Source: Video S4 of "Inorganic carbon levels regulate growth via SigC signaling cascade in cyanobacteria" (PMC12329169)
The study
The authors work with the cyanobacterium Synechocystis sp. PCC 6803 and ask how growth is adjusted to the available inorganic carbon. They compare a control strain (GT-T), a strain lacking the small ω subunit of RNA polymerase (ΔrpoZ), and lines derived from ΔrpoZ that carry one additional point mutation, in the gene ssr1600.

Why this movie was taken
It is one of a set following living cells of each strain in high CO2 or ambient air. This one shows ΔrpoZ-S1 (no ω subunit; Ssr1600 substitution L24S) in air enriched with 3% CO2. Cells were grown for one day in high CO2, diluted, and imaged in a controlled chamber at 32 °C under constant light (40 μmol photons m⁻² s⁻¹). Single panel, wide-field microscope with a DS-Fi3 camera; no fluorescent marker or stain is mentioned. One frame every 2 min for 14 h; the printed clock is hours:minutes. Scale bar 5 µm. The strain is not labelled in the frames; it is taken from the caption.

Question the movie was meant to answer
What do individual cells of this strain do over 14 h in high CO2, in terms of growth, division and integrity?

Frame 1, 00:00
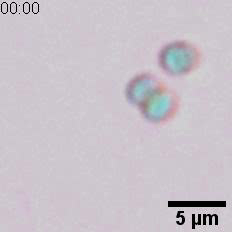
These are single *Synechocystis* cells, spherical cyanobacteria that fix CO2 with light energy captured by chlorophyll and phycobilisomes in their thylakoids. With no stain, pigment absorption and refraction at the envelope provide the contrast. A cell enlarges, then builds an FtsZ-guided septum that pinches it into a two-lobed pair; in this species, each division plane lies perpendicular to the last (PMC5310064).

Carbon-rich air can relieve the carbon limit on growth, but the cell must match its transcription to that supply. In *Synechocystis*, the ω subunit helps RNA polymerase recruit its primary σ factor, SigA; without it the core enzyme stays at normal levels, but carbon-concentrating and carbon-fixing genes are among those turned down (PMC3985657). Cells lacking ω grow in standard conditions yet do not acclimate to high CO2 (PMC10068330). Ssr1600 resembles anti-σ factor antagonists, so L24S might shift σ factor availability and rebalance transcription; that is a hypothesis here. The movie tests whether cells carrying both changes can grow, divide and stay whole in 3% CO2.

At the start, all the cells look intact and pigmented, with smooth, continuous outlines. One is a single round cell roughly 3 µm across. Beside it, two lobes meet at a narrow waist, most likely daughters late in division or just separated, although two touching cells would look similar. One frame cannot show whether they are growing.

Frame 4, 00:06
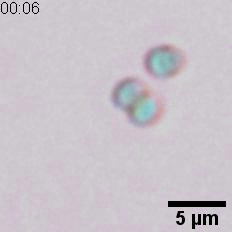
The cells are presumably photosynthesising and building biomass, but six minutes is too short for that to show. If a cell doubled its volume in about 10 h, a plausible pace for *Synechocystis* in good conditions, it would add less than 1% in volume over this interval, and even less in diameter. The single cell keeps its size and shows no constriction, while the pair keeps its narrow waist and stays joined, so septum closure or daughter separation has not visibly advanced. Pigmentation and outlines remain intact.

All three cells shift by about 1.2 µm in the same direction, with their spacing and the pair's orientation preserved. Motile *Synechocystis* strains crawl with type IV pili, but GT-T, the control strain of this study, belongs to a nonmotile lineage that lacks the thick pili (PMC10068330), and cells pulling independently would change their spacing. This is therefore most likely drift of the sample or stage. The interval gives a baseline of intact cells, with no evidence yet for or against growth.

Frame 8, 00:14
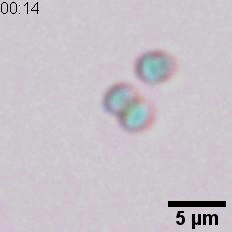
The cells remain whole and pigmented, with no visible step in growth or division over these eight minutes. The single cell keeps its slightly oval outline without a furrow, and the pair holds the same waist. That is compatible with normal growth: septum closure in *Synechocystis* means building peptidoglycan inward and remodelling the outer membrane, which would be expected to take far longer than this. A stalled division would look the same so far, so the pair cannot yet tell us whether its septum is active. The steady outlines do argue against rapid lysis or collapse on entering the chamber.

All three cells again move together, by about 0.9 µm, which is slower than before (roughly 0.1 µm per minute against 0.2). A shared movement that slows while spacing is preserved strengthens the reading of drift, probably the sample settling, over pilus-driven crawling.

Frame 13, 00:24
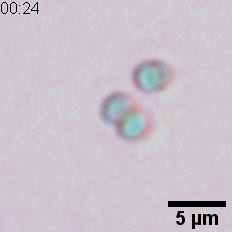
The cells show no visible growth, septum closure or loss of integrity over these ten minutes. The single cell stays slightly oval with no furrow, and the pair keeps its waist and lobe sizes. At the roughly 10 h doubling pace assumed earlier, 24 minutes would add about 3% in volume but only about 1% in diameter, or some 0.03 µm, which is well below the blur of the cell edge. Active carbon fixation and envelope synthesis could therefore be under way without showing, and a growth arrest cannot be excluded either.

Pigmentation persists in all three cells, so they show no gross bleaching or leakage of their contents, although this does not measure photosynthesis itself. They shift together by another 0.9 µm or so, at nearly the previous pace and with their spacing kept, which still fits sample drift better than independent pilus-driven crawling.

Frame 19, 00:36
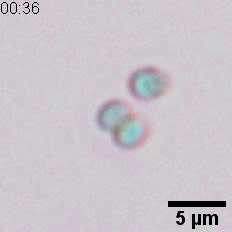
The cells are still in a phase where any growth is too slow to see. The single cell shows no furrow, and the pair keeps its waist and lobe sizes, so neither septum initiation nor daughter separation has visibly advanced. The single cell's oval outline is worth tracking, because a *Synechocystis* cell lengthens slightly before it constricts. It could be an early predivisional cell, but part of the oval is probably optical, since all three cells carry a pale fringe on the same side. A furrow across its long axis would settle this.

Pigmentation and outlines persist in all three cells, extending the record of intact envelopes to 36 minutes without showing whether the L24S substitution supports growth. The cells move together by only about 0.7 µm in 12 minutes (0.06 µm per minute), so the shared movement is still slowing, as expected for a settling sample.

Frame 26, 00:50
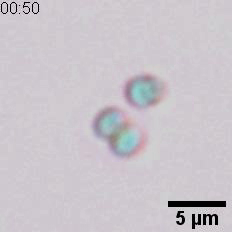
The cells still show no division step after 50 minutes, and any growth is only at the edge of what can be measured. The single cell has no furrow across its long axis, so the frames do not support early constriction, and the pair keeps its waist, lobe sizes and orientation. At the assumed 10 h doubling pace, each cell would by now have gained about 6% in volume and 4% in projected area. The area the three cells cover has in fact risen by nearly 4%, but about half of that came in the first 15 minutes, too fast for growth and probably a settling of focus, so slow growth is possible but not yet secure.

The lobe of the pair farther from the single cell keeps a brighter centre than its partner. This is probably a difference in focal height rather than in pigment content, since sisters would inherit similar thylakoids. All three cells stay pigmented and whole, with no sign of lysis.

They move together by about 0.75 µm, at nearly the last pace (0.055 µm per minute), so the drift has levelled off rather than slowed clearly further.

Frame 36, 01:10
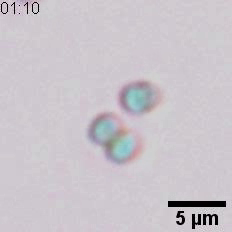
The single cell may be starting to elongate, but the evidence is still marginal. Its outline is now slightly more egg-shaped, with a dimmer zone between its bright core and the tapered end facing away from the pair. That zone persists throughout the interval, so it is probably a real feature of the cell. It could be a predivisional cell extending one end out of focus, or a tilted cell seen through the one-sided optical fringe. No furrow crosses it, so constriction has not been shown.

The pair keeps its waist and orientation. The area the three cells cover is now about 6% above the start, having risen slowly since 00:36. This is what a 10 h doubling of volume would give, and it is the first sign that the cells are building biomass, although slight changes in tilt or focus could add to it.

All three cells remain pigmented and whole. Their shared movement, about 0.7 µm in 20 minutes (under 0.04 µm per minute), has slowed again with spacing preserved, as expected for drift.

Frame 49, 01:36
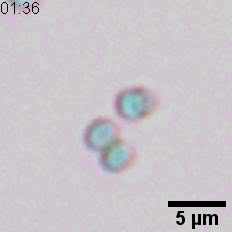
The joined pair now pivots and probably levels. Its axis holds steady until about 01:24, then turns by roughly 7–10° within a few minutes and stays there, with the lobe farther from the single cell swinging away from it. The lobe centres move from roughly 2.2 to 2.3 µm apart and the notch looks slightly clearer. The farther lobe's bright centre also fades toward its partner's, so the pair is probably tipping into the focal plane, which lengthens its projected distance without growth and supports the earlier focal-height explanation. Daughters rounding up as the septum matures could add to the clearer notch, but envelope growth is too slow to turn the pair this quickly.

Shared drift still moves the group, but it cannot produce this turn. A slip on the surface or passive settling fits best, since the GT-T background lacks the thick pili used for crawling (PMC10068330).

The area covered by the three cells is about 12% above the start, more than a 10 h doubling predicts, so part of it comes from this levelling. The single cell keeps its tapered, dimmer end with no furrow, so elongation remains unproven. A fourth cell has drifted into the edge of the field. The three fully visible cells stay pigmented and whole.

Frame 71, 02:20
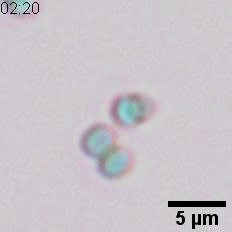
The single cell now looks more like a dividing cell than an oval one. Its long axis gains roughly 0.1–0.15 µm while its width barely changes, and the boundary between its bright core and dim end sharpens, with dark spots on both flanks. These resemble the sides of the pair's waist, so this is probably a two-lobed cell tilted in depth, its far lobe out of focus. An actual inward furrow is still not resolved, and a gradual tilt could produce the same lengthening, so septum formation remains a hypothesis.

The pair's earlier turn has stopped, and its waist persists without separation. Both lobes' pale cores look oval across the pair's axis, about 1.75 by 1.2 µm in the farther lobe. This could be widening ahead of a perpendicular second division, but no new furrow is visible. The cells now cover about 15% more area than at the start. Tilt accounts for some of that, but each lobe also looks marginally wider across the pair's axis, so slow growth is probably under way. All three cells remain whole and pigmented.

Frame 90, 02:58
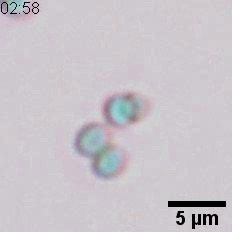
The pair is now measurably growing. Each lobe has widened across the pair's axis by about 0.15 µm since the start, from roughly 2.8 to 2.9–3.0 µm, which levelling along that axis would not produce. The three cells together cover about 20% more area, although tilt contributes to that figure. The pale core of the lobe farther from the single cell stays oval across the pair's axis, unchanged from the previous interval, so widening ahead of a perpendicular division remains plausible. The pair stays joined, with little change in lobe spacing or orientation, and no new furrow is visible.

The single cell continues to look like a dividing cell seen at a tilt. Its long axis gains roughly another 0.15 µm, with almost no change in width. The dark spots flanking its middle become more distinct, and a small pale centre emerges in the dim end. Two lobes at different depths, joined by a waist, would explain this better than a simple tapered end. FtsZ-guided inward growth of the envelope is probably shaping that waist, but the far lobe coming into focus as the cell levels would also sharpen it, so active constriction is not proven. All three cells remain whole and pigmented after almost three hours, without detectable lysis or completed division.

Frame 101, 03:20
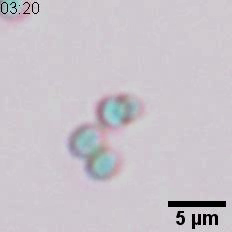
The single cell is now best read as a two-lobed dividing cell whose far lobe is becoming recognisable. Its dim end keeps a small pigmented core of its own, and the dark band between the two lobes persists and sharpens, which a simple tapered end would not explain. Total length does not visibly increase, so this interval gives no sign of further elongation. Either the septum is deepening at the waist, or the far lobe is levelling toward focus. Both could act together, and the frames cannot yet rank them.

In the pair, the pale cores stay oval across the pair's axis, as they have for more than an hour; in the lobe farther from the other cell the core is about one and a half times as long as wide. A shape that lasts this long is probably real, and it fits each daughter lengthening ahead of a perpendicular division. No furrow crosses either lobe, however, and lobe spacing stays near 2.5 µm. All cells remain pigmented and whole.

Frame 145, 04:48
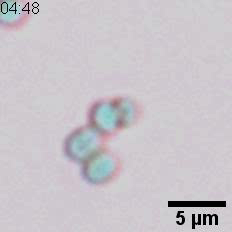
The slow growth of the pair now becomes visible by eye. Both lobes lengthen across the pair's axis; in the lobe farther from the other cell the outline gains about 0.15–0.2 µm and its pale core about 0.25 µm, while the core's width barely changes. Their lobe spacing stays near 2.5 µm, so levelling of the whole pair explains this poorly. Each daughter therefore seems to be elongating ahead of a perpendicular division. Neither lobe has a furrow yet. The cells together now cover about 35% more area than at the start.

The two-lobed cell's far lobe shows a larger, clearer core, and its total length increases by about 0.4 µm. Growth of the new daughter probably contributes, but its lobe spacing barely changes, so levelling toward focus remains possible and septum closure is unproven.

The gap between this cell and the pair closes into apparent contact as their centres approach by about 0.3 µm. Shared drift cannot do that; growth of both cells, settling or adhesion could. All remain pigmented and whole, which suggests that this strain can build biomass in 3% CO2.

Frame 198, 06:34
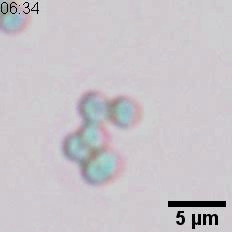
One daughter of the original pair is now dividing again, the first septation this movie shows from its start. The lobe nearer the other two-lobed cell extends, its pale core splits in two from about 05:00, and a notch deepens over the next hour or so, leaving two lobes 1.8 µm apart. Their axis lies nearly at right angles to the pair's, confirming the suspected perpendicular plane. FtsZ-guided envelope ingrowth probably drives the furrow, though closure is not resolved. Its sister keeps enlarging as an oval without a furrow, so the two are out of step.

The other two-lobed cell levels abruptly between about 04:54 and 05:00, most of it within two to four minutes, and its lobe spacing jumps by more than half a micrometre, far too fast for growth. At 05:00 a cell about 10 µm away, at the edge of the field, also changes its focus and outline abruptly, while the pair between them stays put. A shared nudge that let raised cells settle onto the surface would explain both, although release of a strained contact could have helped. The elongation noted earlier was therefore probably largely tilt. Spacing then changes only slightly, consistent with daughters growing or parting slowly.

All remain pigmented and whole, so this strain both grows and starts new divisions in 3% CO2.

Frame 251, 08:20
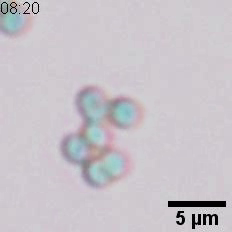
The second daughter of the original pair now follows its sister into division. A faint cleft crosses its oval core by about 06:52 and becomes a clear furrow over the next hour or so, leaving two lobes about 1.7 µm apart. Their axis again lies nearly perpendicular to the original pair's, so both sisters use similar planes and the pair becomes a four-lobed cluster. The lag is modest, so the sisters were only slightly out of step, perhaps through small differences in size at birth.

In the first sister, lobe spacing grows from about 1.75 to 2.0 µm, consistent with continuing constriction and daughter growth, though closure is unresolved. A paler gap opens where the four lobes meet, probably as they round up.

In the other two-lobed cell, the lobe farther from its bright, round partner lengthens across their shared axis, probably ahead of division; no furrow is clear. Its partner enlarges only slightly. All remain pigmented and whole, so growth and division continue in 3% CO2 without visible lysis.

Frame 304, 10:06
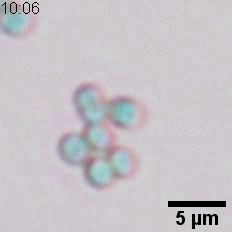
The four-lobed cluster is moving from furrowing toward separate, rounder daughters. In the second sister, the cleft deepens most clearly by about 09:12 and its lobes part from roughly 1.7 to 2.0 µm. The first sister's lobes move from about 2.0 to 2.25 µm apart. Septal peptidoglycan growth and outer-membrane constriction probably drive this, with daughter enlargement adding to the spacing, but closure is not resolved.

In the other two-lobed cell, the elongated daughter now probably begins dividing too. It lengthens by several tenths of a micrometre and its core gradually resolves into two parts, about 1.3 µm apart, roughly across the axis it shares with its partner. No deep notch yet indents its outline. The partner becomes egg-shaped, with a dimmer end facing away from its sibling; this could be growth partly in depth or another tilt.

All remain pigmented and whole, so a second lineage now appears to be entering division in 3% CO2.

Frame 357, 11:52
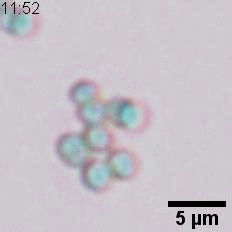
The second lineage is now clearly dividing. In the other two-lobed cell, the elongated daughter develops a notch between about 10:42 and 11:00, and its lobes move from roughly 1.2 to 1.8 µm apart. This confirms the division suspected earlier, probably through septal ingrowth with continued daughter growth.

Its partner gradually develops a dark band, beyond which a dimmer lobe emerges on the side facing the sibling. It is probably dividing too, with its lobes at different depths, though tilt could sharpen the band and no furrow is resolved. The pale end facing away, noted earlier as possible growth, now looks more like optical fringe. The separate cell at the edge of the field develops a similar dark band from about 11:00 and a second pale core beyond it. It may be dividing as well, but it is only partly in view.

In the four-lobed cluster, both sister pairs spread to about 2.4 µm and the central gap widens, consistent with daughters enlarging and rounding. The largest, outermost daughter lengthens slightly across its pair's axis, perhaps ahead of its next division, but has no furrow.

All these cells stay pigmented and whole, so division continues in both clustered lineages at nearly 12 h in 3% CO2.

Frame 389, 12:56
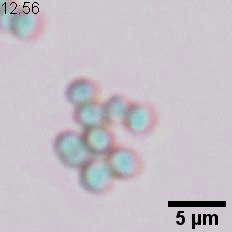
The two-lobed partner in the second lineage tips level, revealing that it has been dividing too. Its dark band and overlapping lobes persist through 12:52, but by 12:56 the lobes lie side by side with a clear waist, their projected spacing jumping from about 1.5 to 2.05 µm. Growth cannot do that in a few minutes, so the lobes were already formed and stacked in depth, and the dark band was largely overlap rather than a deepening septum. This resembles the abrupt levelling at 05:00, but now the cell at the edge of the field shows no matching jump, so the cause is probably local. Daughter growth may strain contacts until one slips.

Its sibling's lobes part slowly, from about 1.85 to 2.1 µm, as expected for continuing constriction and growth. In the other lineage, the large outermost daughter stays oval and lengthens slightly, still without a clear furrow.

The four lobes recognised early have thus become eight, all pigmented and whole, so every one of them has divided or is visibly dividing in 3% CO2, though septum closure remains unresolved.

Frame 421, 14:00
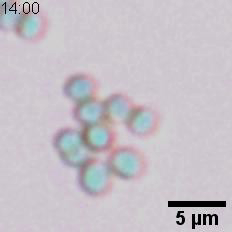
The largest, outermost daughter is now entering another division, the one suspected since 11:52. Its pale core becomes uneven soon after 13:06 and resolves by about 13:50 into two parts, 1.2 µm apart and nearly perpendicular to its pair's axis. A septum is probably starting to grow inward, but no deep notch indents the outline. Its parent furrowed between 04:48 and 06:34, so this lineage cycles in roughly 7–9 h, somewhat faster than the 10 h assumed. Its smaller sister stays round, probably because it began smaller: in other *Synechocystis* work the smaller of two sisters takes longer to divide (PMC5310064). Growth in depth would be hidden here, however.

Both daughters in the neighbouring pair lengthen roughly across their axis, probably ahead of division. The recently levelled pair spreads from about 2.1 to 2.4 µm, mostly in the first few minutes, while its brighter lobe looks smaller, so much of this is further levelling.

All cells stay pigmented and whole to 14 h, and the cluster covers about two and a half times its starting area. At single-cell level, this strain grows and divides repeatedly in 3% CO2 without visible lysis; crediting L24S with that needs the parent ΔrpoZ strain for comparison.

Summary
*Synechocystis* uses light to fix CO2, builds biomass and enlarges, then divides by inward septum growth, probably FtsZ-guided as in other work. Growth is slow but steady: the tracked cells cover about 6% more area by 01:10, 20% by 02:58 and 35% by 04:48, reaching about two and a half times the starting area by 14:00. Part of the early rise is cells tipping level, but by 02:58 both lobes of the original pair have also widened across their shared axis, which tipping along that axis would not produce. One lobe furrows by 06:34, and its sister has a clear furrow by 08:20, both nearly perpendicular to the previous division. The apparent single cell proves to be a two-lobed cell tilted in depth, which levels within minutes at about 05:00. One of its lobes develops a notch by about 11:00. The other is seen as two lobes when it levels at 12:56, having divided or begun dividing while stacked in depth. The four early lobes thus become eight. By 14:00 the largest daughter is probably starting another division, about 7–9 h after its parent furrowed. The tracked cells stay pigmented and whole, and remain clustered.

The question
In 3% CO2, these cells grow, divide repeatedly and show no visible lysis or bleaching over 14 h. The movie answers this clearly for one small cluster: 00:00 and 02:58 show the starting cells and their early growth, 08:20 the four-lobed cluster from the pair, and 14:00 eight intact cells with one probably dividing again. The parent strain looks different in its companion movie: in ΔrpoZ at high CO2, one cell of a pair bursts at 01:00 and the other by 02:34, while a third stays whole to the end of that movie at 08:08. The GT-T control, also intact, goes from four lobes to about eight by 08:00, against nearly 13 h here, so the S1 cells may be slower, although start sizes and optics differ. For the strains as a whole, the answer is partial. Few cells are followed, septum closure is not resolved, and retained pigment does not measure viability or photosynthesis. The contrast with ΔrpoZ fits a rescue by L24S but one movie per strain cannot prove it, and rebalanced σ factor availability remains a hypothesis.

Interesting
1. Larger daughters may divide sooner. The outermost daughter probably starts dividing by 14:00 while its smaller sister stays round. This fits earlier single-cell work, in which *Synechocystis* adds a roughly constant volume per cycle and the smaller sister takes longer (PMC5310064). Confidence is moderate, because depth hides volume. Membrane-stained z-stacks of many lineages could test whether the rule holds without ω.

2. Successive planes are nearly perpendicular in both daughters of the pair, as in all 140 cells scored in that earlier work (PMC5310064). The pattern itself is fairly certain. That it persists without ω suggests division-site placement does not need ω, but this rests on few cells and the caption's genotype. FtsZ and Min fluorescence in all three strains could test it.

3. Dividing cells twice level abruptly, within minutes, at about 05:00 and 12:56. The first time, a cell about 10 µm away changes in the same two minutes, which suggests a shared disturbance; the second is local and may be a contact slipping under growth. Pilus pulling is unlikely, since the GT-T control lineage is nonmotile and lacks thick pili (PMC10068330), though some *pil* genes rise when ω is missing (PMC3985657). The tipping is fairly certain, the cause speculative. Rapid z-stacks with surface beads would separate a nudge of the sample from cell-driven movement.

